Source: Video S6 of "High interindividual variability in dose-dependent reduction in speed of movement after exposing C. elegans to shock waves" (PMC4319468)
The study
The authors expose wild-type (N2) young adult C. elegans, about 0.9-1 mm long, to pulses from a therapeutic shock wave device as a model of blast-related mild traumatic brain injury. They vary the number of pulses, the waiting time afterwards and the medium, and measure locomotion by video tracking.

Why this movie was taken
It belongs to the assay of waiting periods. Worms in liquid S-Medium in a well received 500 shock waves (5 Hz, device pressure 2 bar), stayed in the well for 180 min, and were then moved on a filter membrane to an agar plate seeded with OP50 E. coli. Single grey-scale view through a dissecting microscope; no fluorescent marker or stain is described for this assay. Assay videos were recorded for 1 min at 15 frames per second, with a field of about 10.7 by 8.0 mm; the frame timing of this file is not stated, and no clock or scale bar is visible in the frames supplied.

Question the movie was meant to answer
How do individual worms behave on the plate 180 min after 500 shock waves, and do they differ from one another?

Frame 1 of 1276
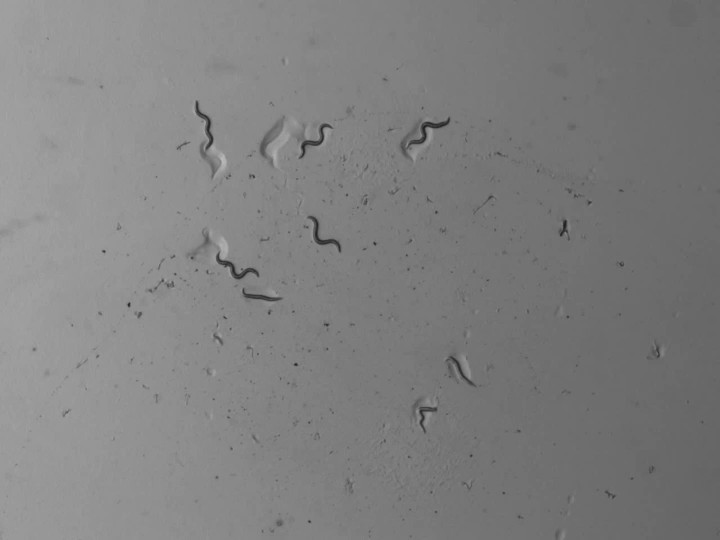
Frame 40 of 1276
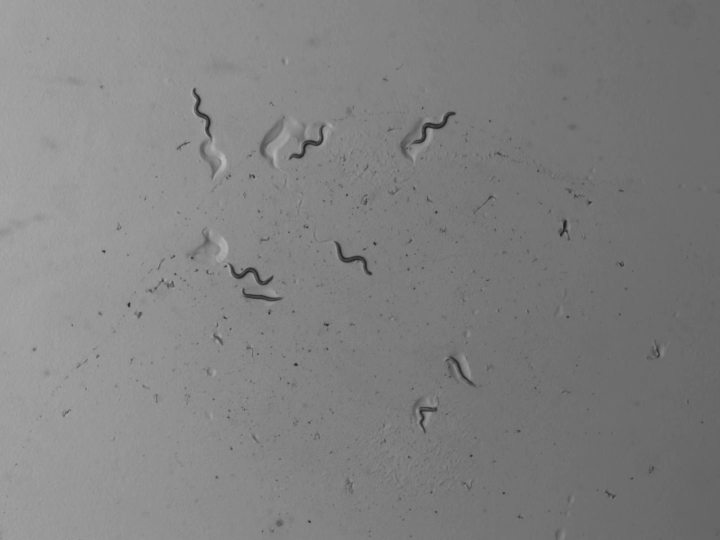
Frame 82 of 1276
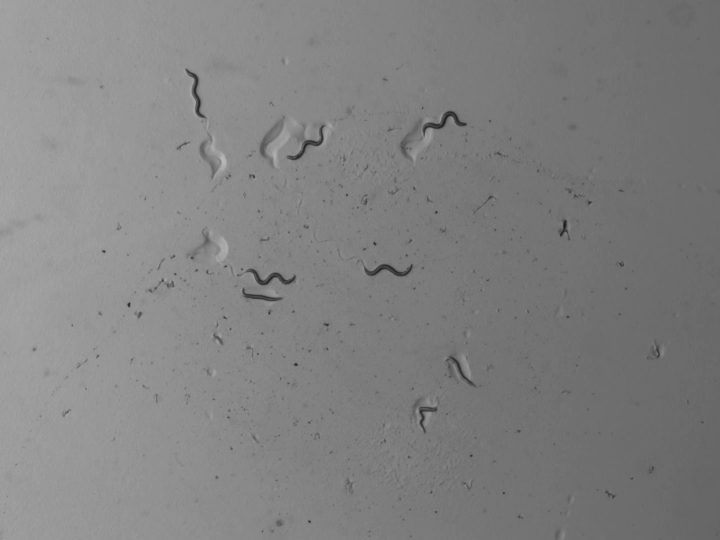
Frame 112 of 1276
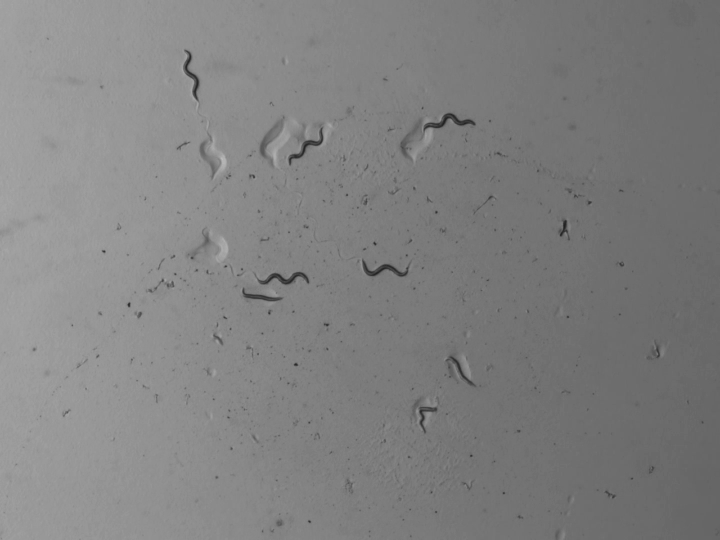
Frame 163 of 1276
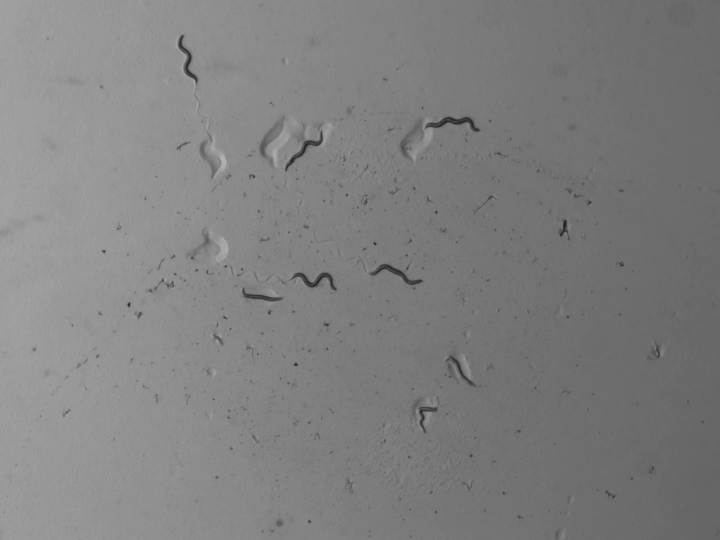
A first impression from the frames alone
Every short worm is immobile and every full-length worm moves. Seen: the three still worms measure about 0.6-0.7 mm along the visible body, and the five movers about 0.9-1 mm. Body length and movement therefore split the eight worms identically. If three short worms were assigned at random among eight, all three being the still ones has a chance of 1 in 56; the grouping was noticed after the fact, so this is only a guide. Inference: shortening may be part of the immobile state (hypercontracted muscle, lost internal pressure, or shrinkage after death), or smaller worms may have been more vulnerable. The first predicts normal length before exposure and the second predicts short worms beforehand. Length could then serve as a simple injury readout beside speed.

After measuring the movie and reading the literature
Paralysed worms are not generally short
In this dish the 3 motionless worms are about a third shorter than the 5 crawling ones, but in another movie 13 of 13 measured motionless worms, freshly shocked, are near full length, so shortness is not a general part of the paralysis; why these three are short is untested.

The tests that would settle why these worms are short (touch, viability, higher magnification, length before exposure) cannot be run on these files. What can be tested is whether paralysis and shortness go together, and in general they do not.

In this movie they do. Three of three still worms measure 687, 640 and 580 um and shift by at most 15 um; five of five crawlers have track medians of 870-952 um. The gap holds at three thresholds and fails at the lowest, where one still worm merges with its liquid rim. Receding liquid adds about 5% to the straight worm, far less than the missing third; the other two were not corrected.

Video S5 shows worms filmed without waiting after the same 500 pulses. There, 13 of 13 separately measured still worms are 895-1083 um. One moving worm is 894 um, another 1031 um, so length does not separate the groups. Straight, paralysed worms were also reported after ultrasound in PMC6726767. Shortening is therefore not built into acute paralysis. S5 says nothing about 180 min.

The opposite statement, that very short bodies are still, is not contradicted: S5 adds one still 0.56 mm piece, and no body under 0.7 mm was seen moving. Slightly longer worms break it. Without shock waves, in S4, one worm of 757 um stays put while one of about 800 um crawls 2.1 mm; in S2 one of about 840 um moves.

The cause is inferred. One of the three has a blunt, squared end, and fragments lie nearby, so dead or damaged bodies are my first choice at about 45%. Against it, the straight worm looks intact with adult-like width, and a pale, collapsed-looking body in S5 is 893 um long. Smaller worms from an uneven culture come next (about 25%). Late shrinkage in worms that do not recover (about 18%) remains open; contraction at death is known from PMC5863043, though it is transient and was not studied with shock waves.

The source paper plots roughly 40% paralysed for this condition (Fig. 3) and nowhere found relates length to mobility; all five figures and Table S1 were viewed. Its tracking limits were set per video, so these bodies may or may not have been counted. Later shock-wave studies admit only worms over 650 um, which two of these three would fail. What is left as new is a size split in one dish of eight, of low interest until individual worms are followed.

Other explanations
(1) Originally smaller or younger worms, perhaps more vulnerable, about 25%. For: lengths fit late larvae (established knowledge); a worm of about 800 um crawls in the 0-pulse control, so size varies in the culture. Against: adult-like width of the straight worm. No worm under 0.7 mm was seen moving, so vulnerability is untested.
(2) Late contraction or shrinkage in worms that fail to recover or die during the 180 min, about 18%. For: absent in S5 at 0 min; death contraction is known in young adults. Against: published death contraction is transient; the angled body looks broken; no time series.
(3) Contraction as part of the paralysis from the start, about 5%. Against: 13 of 13 in S5.
(4) True length normal, ends hidden or foreshortened, about 5%. About 5% measured in 1 of 3; over 25% needed.
Other or mixed causes: about 2%. The three may not share one cause.

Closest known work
Nearest: PMC5863043 (opened): young adults killed by peroxide or heat transiently shorten. Same: short body with loss of movement. Differs: no shock waves; death and time course were observed there, neither here.
PMC6726767 (opened): ultrasound-paralysed worms are completely paralysed and straight, as in S5; no shortening in passages read.
PMC12565115, PMC13203884 (opened): later radial shock-wave studies include only worms over 650 um; two of our three would fail. No length-mobility link in passages read.
PMC12776109 (opened): earlier well exposures caused severe paralysis with partial recovery; possible wall collisions. PMC6043530 (opened): reduced lifespan. No body length found in either.
Left as new: only the split in one dish of eight, without a cause.

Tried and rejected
Width to separate larva from contracted adult: unsafe, liquid makes full-length control worms read thin. Image correlation for twitching: uninformative, static debris also dips. 'Crawlers are shorter than paralysed worms' in S5: dropped, because one crawler is 894 um but another worm that moved its body (136 um centroid shift, so moving by the paper's rule) is 1031 um, and bent bodies may measure short. Merged pairs (for example 1901 um in S5) and agar imprints were not counted; automatic S4 and S2 tracks include imprints and merges, so only clean tracks are quoted. S5 scale assumes the same 10.7 mm field. My earlier label 'artefact' is withdrawn: the size split is real, its cause is not shown. Searches 33 and 34 found nothing relevant.

